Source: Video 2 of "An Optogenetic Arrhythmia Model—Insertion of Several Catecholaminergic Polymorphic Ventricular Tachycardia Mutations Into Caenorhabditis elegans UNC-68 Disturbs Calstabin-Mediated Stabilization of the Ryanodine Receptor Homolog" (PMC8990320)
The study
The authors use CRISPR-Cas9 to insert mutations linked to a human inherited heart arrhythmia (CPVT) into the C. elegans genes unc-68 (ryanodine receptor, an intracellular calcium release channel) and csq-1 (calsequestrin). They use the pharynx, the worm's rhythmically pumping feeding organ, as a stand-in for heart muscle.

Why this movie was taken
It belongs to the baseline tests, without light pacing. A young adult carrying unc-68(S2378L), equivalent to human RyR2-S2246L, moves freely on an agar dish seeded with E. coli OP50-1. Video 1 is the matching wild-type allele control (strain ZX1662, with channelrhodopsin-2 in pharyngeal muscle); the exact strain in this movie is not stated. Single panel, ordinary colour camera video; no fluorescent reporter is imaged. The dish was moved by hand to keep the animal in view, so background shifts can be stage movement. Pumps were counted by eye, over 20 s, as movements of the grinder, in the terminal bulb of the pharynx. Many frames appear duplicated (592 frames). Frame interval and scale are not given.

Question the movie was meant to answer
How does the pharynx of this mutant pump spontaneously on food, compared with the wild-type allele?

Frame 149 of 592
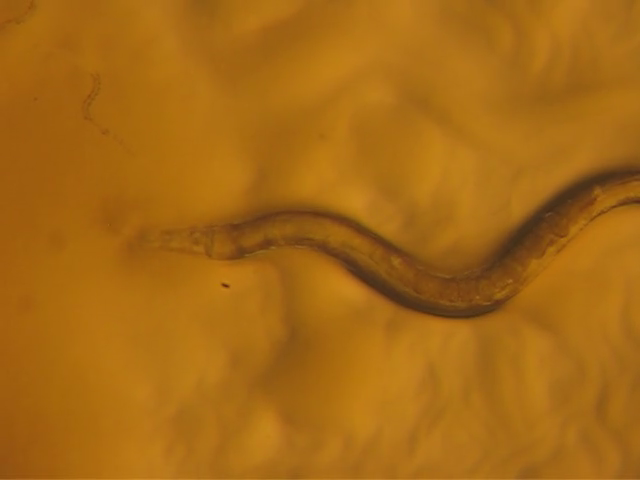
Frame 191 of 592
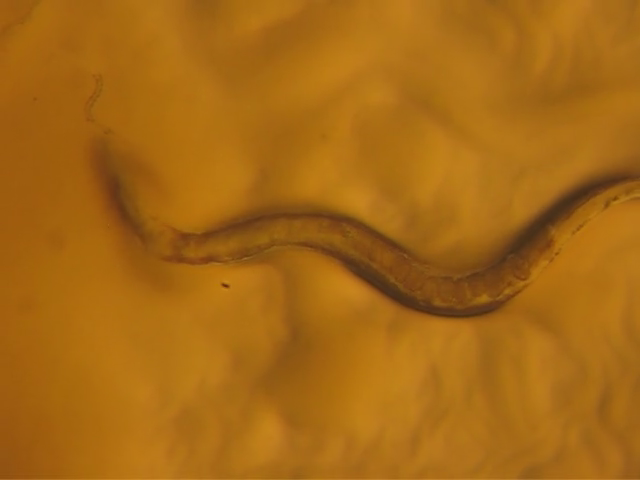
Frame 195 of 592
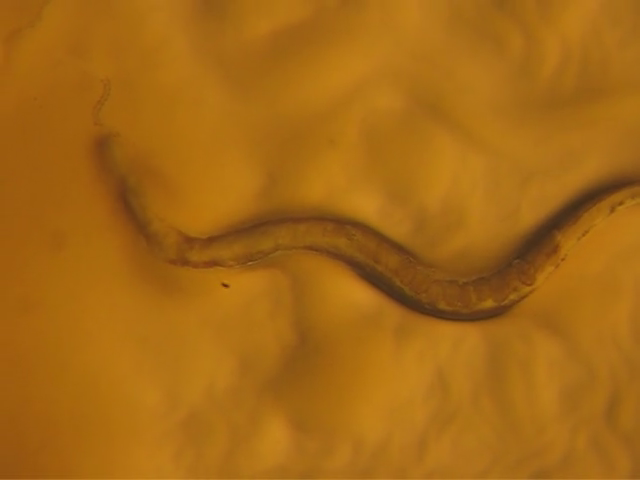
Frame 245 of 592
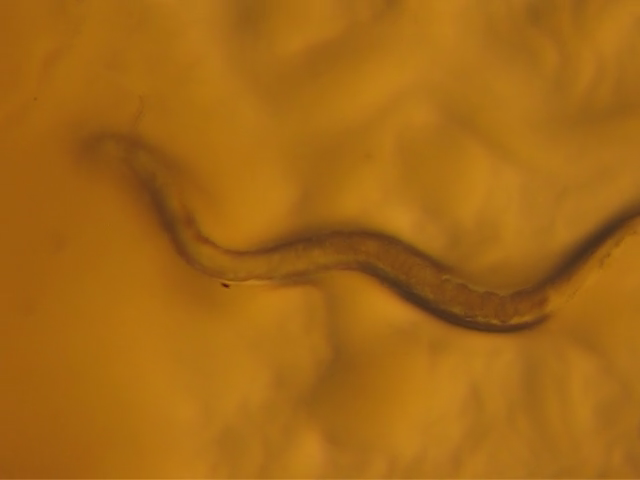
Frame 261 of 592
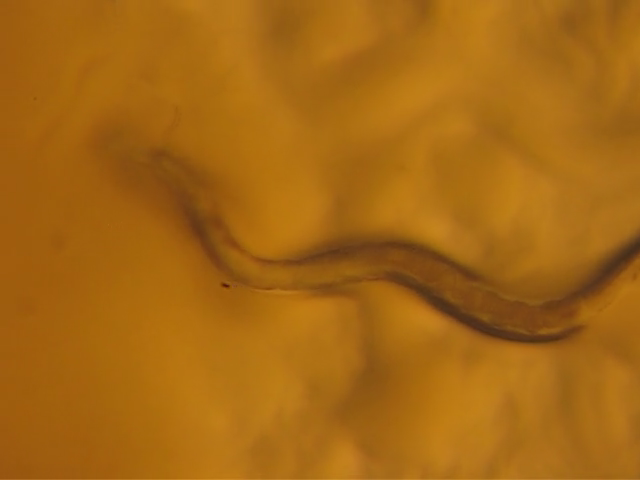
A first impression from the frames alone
The grinder lacks a control-like rhythm in separate legible windows while body-wall muscle works. Seen in the notes' tracking: the dark spot drifts with the neck but makes no regular stroke in 118-163 and 411-456, with a shorter quiet view at 312-326. The control strokes about every five to six frames. The two long windows are far apart, so if the quiet is real it recurs or persists. Established: pharyngeal and body-wall motor systems are largely separate. Inference: the pharynx may be in a long behavioural pause, have reduced excitability, or be making strokes too small to resolve. The corpus is never in focus, so corpus contractions that fail to reach the terminal bulb are also possible. One animal cannot assign this to S2378L.

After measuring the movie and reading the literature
A crawling mutant worm's grinder shows no rhythm
In the one mutant worm filmed, the food-crushing grinder shows no regular beat of normal size in any of six short clear views, although the worm keeps crawling, while the one control worm's grinder beats about every 5.4 frames by the same measurement.

A feeding worm's pharynx pumps several times a second, and the grinder in its terminal bulb makes a small stroke each time. The first reader suspected that the mutant's grinder lacks this rhythm. In the one mutant animal filmed, that holds in 6 of 6 windows I could track. The cause is untested, and 77% of the movie cannot be scored.

I followed the grinder relative to the front of the gut. The control gives one sharp line, period about 5.4 frames, in 7 of 7 sub-windows (0.52-0.88 px), while a gut patch in the same worm stays mostly below 0.3 px. In the mutant, amplitude in the control's band is 0.06-0.17 px; the control cut to the same lengths never falls below 0.30 px. Artificial 0.8 px strokes added to the mutant frames came back at a median of 0.38-0.54 px. A regular beat of control size would have been seen.

Several measurements limit this. Single excursions of 0.56-0.90 px remain in four windows, so isolated strokes are ruled out only in 394-409 and 412-435, and the first of these tracks poorly. Strokes under about 0.5 px are not firmly excluded everywhere. Sideways motion reaches 0.40 px in one window. Frames 312-328, one of the reader's three views, are inconclusive.

Body-wall muscle works: the neck advances roughly four to six times faster than the control's.

The best explanation, about 50%, is a feeding pause in a crawling animal. Long pauses that grow as food thins are established, and tracks without pumping are rare but real. The worm heads into a smooth area, though I could not show a lawn edge. Small or hidden strokes are the main rival, about 23%.

The paper gives evidence both ways on the mutation. Mean pumping on food is about 0.9 of control, and maximal paced rate is normal, which argues against a lasting loss of excitability. Yet some paced S2378L animals drop to 1-2.5 Hz, and Figure S1 shows two traces because this allele varied strongly between animals. Intermittent stopping by this allele therefore stays possible, about 15%; as a novel finding I put it at 10%.

The nearest known result is the source paper itself. What is left is narrow: a clip cited for modest slowing shows no control-like pumping where the grinder is legible. That makes it a poor illustration of the plotted mean, rather than evidence of a new effect.

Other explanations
(1) Strokes present but small, irregular or hidden by focus and compression: about 23%. For: sub-0.5 px strokes not firmly excluded, single excursions remain in 4 of 6 windows, faint bump in 312-328. Against: matched test and injections; dot is discrete and sharp.
(2) Allele-linked intermittent stopping of the pharynx: about 15%. For: paced S2378L has a low tail, about 6 of 38 animals near 1-2.5 Hz (my reading of Figure 2A); Figure S1 shows two S2378L traces 'because that allele showed strong variations between different recorded animals', one nearly flat at the plotted scale. Against: paced, not spontaneous; normal maximal rate; mean loss on food only about 10%; one animal here.
(3) Corpus contracts without the terminal bulb: about 6%; not testable, corpus out of focus.
(4) Wrong structure tracked: about 4%. Against: a dot at a similar distance from the gut front as the control grinder.
(5) Lamp light holding channelrhodopsin-expressing pharynx contracted: about 2%. The on-food method mentions no added retinal and the control strain carries the channel and pumps.

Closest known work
PMC8990320 (opened; source and nearest): same allele, same movie; modest mean slowing on food and animal-to-animal variation under pacing. Left as new: only that this clip shows no control-size grinder rhythm in its legible windows. PMC5727474 (opened): same group; unc-68 null pumps on food 32% slower, so pumping persists without the channel; means only. PMC5296638 (opened): bursts and long pauses (>600 ms) depending on food; same kind of event, wild type and serotonin mutants in microfluidics. PMC9462848 (opened): crawling worms; <1% of non-L1 tracks without pumping; unc-31 worms have long pauses, unlike wild type; no unc-68. PMC10752585 (opened): inhibiting pumping raises roaming and lawn leaving. PMC5760098 (abstract only): silencing body-wall muscle lowers pumping.

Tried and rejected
Exact frame duplication: not found. First track of 384-409 jumped 4-5 px at a refocus near 395, and its 0.69 px 'amplitude' is that jump; retrack of 394-409 gives 0.08-0.13 px but with scores near 0.70. First pass of 485-500 gave 0.41 px at score 0.80; retrack of 481-499 gives 0.19 px. A hidden alias of the control rhythm was considered because the control is decoded at every 2nd frame (0.184 could be 0.316 c/f); mutant amplitudes over 0.245-0.48 c/f are 0.08-0.34 px, the 0.34 being in the 14-frame window 367-380. Frames 196-219 and 568-591 are too blurred or bent to score. A lawn edge could not be shown.

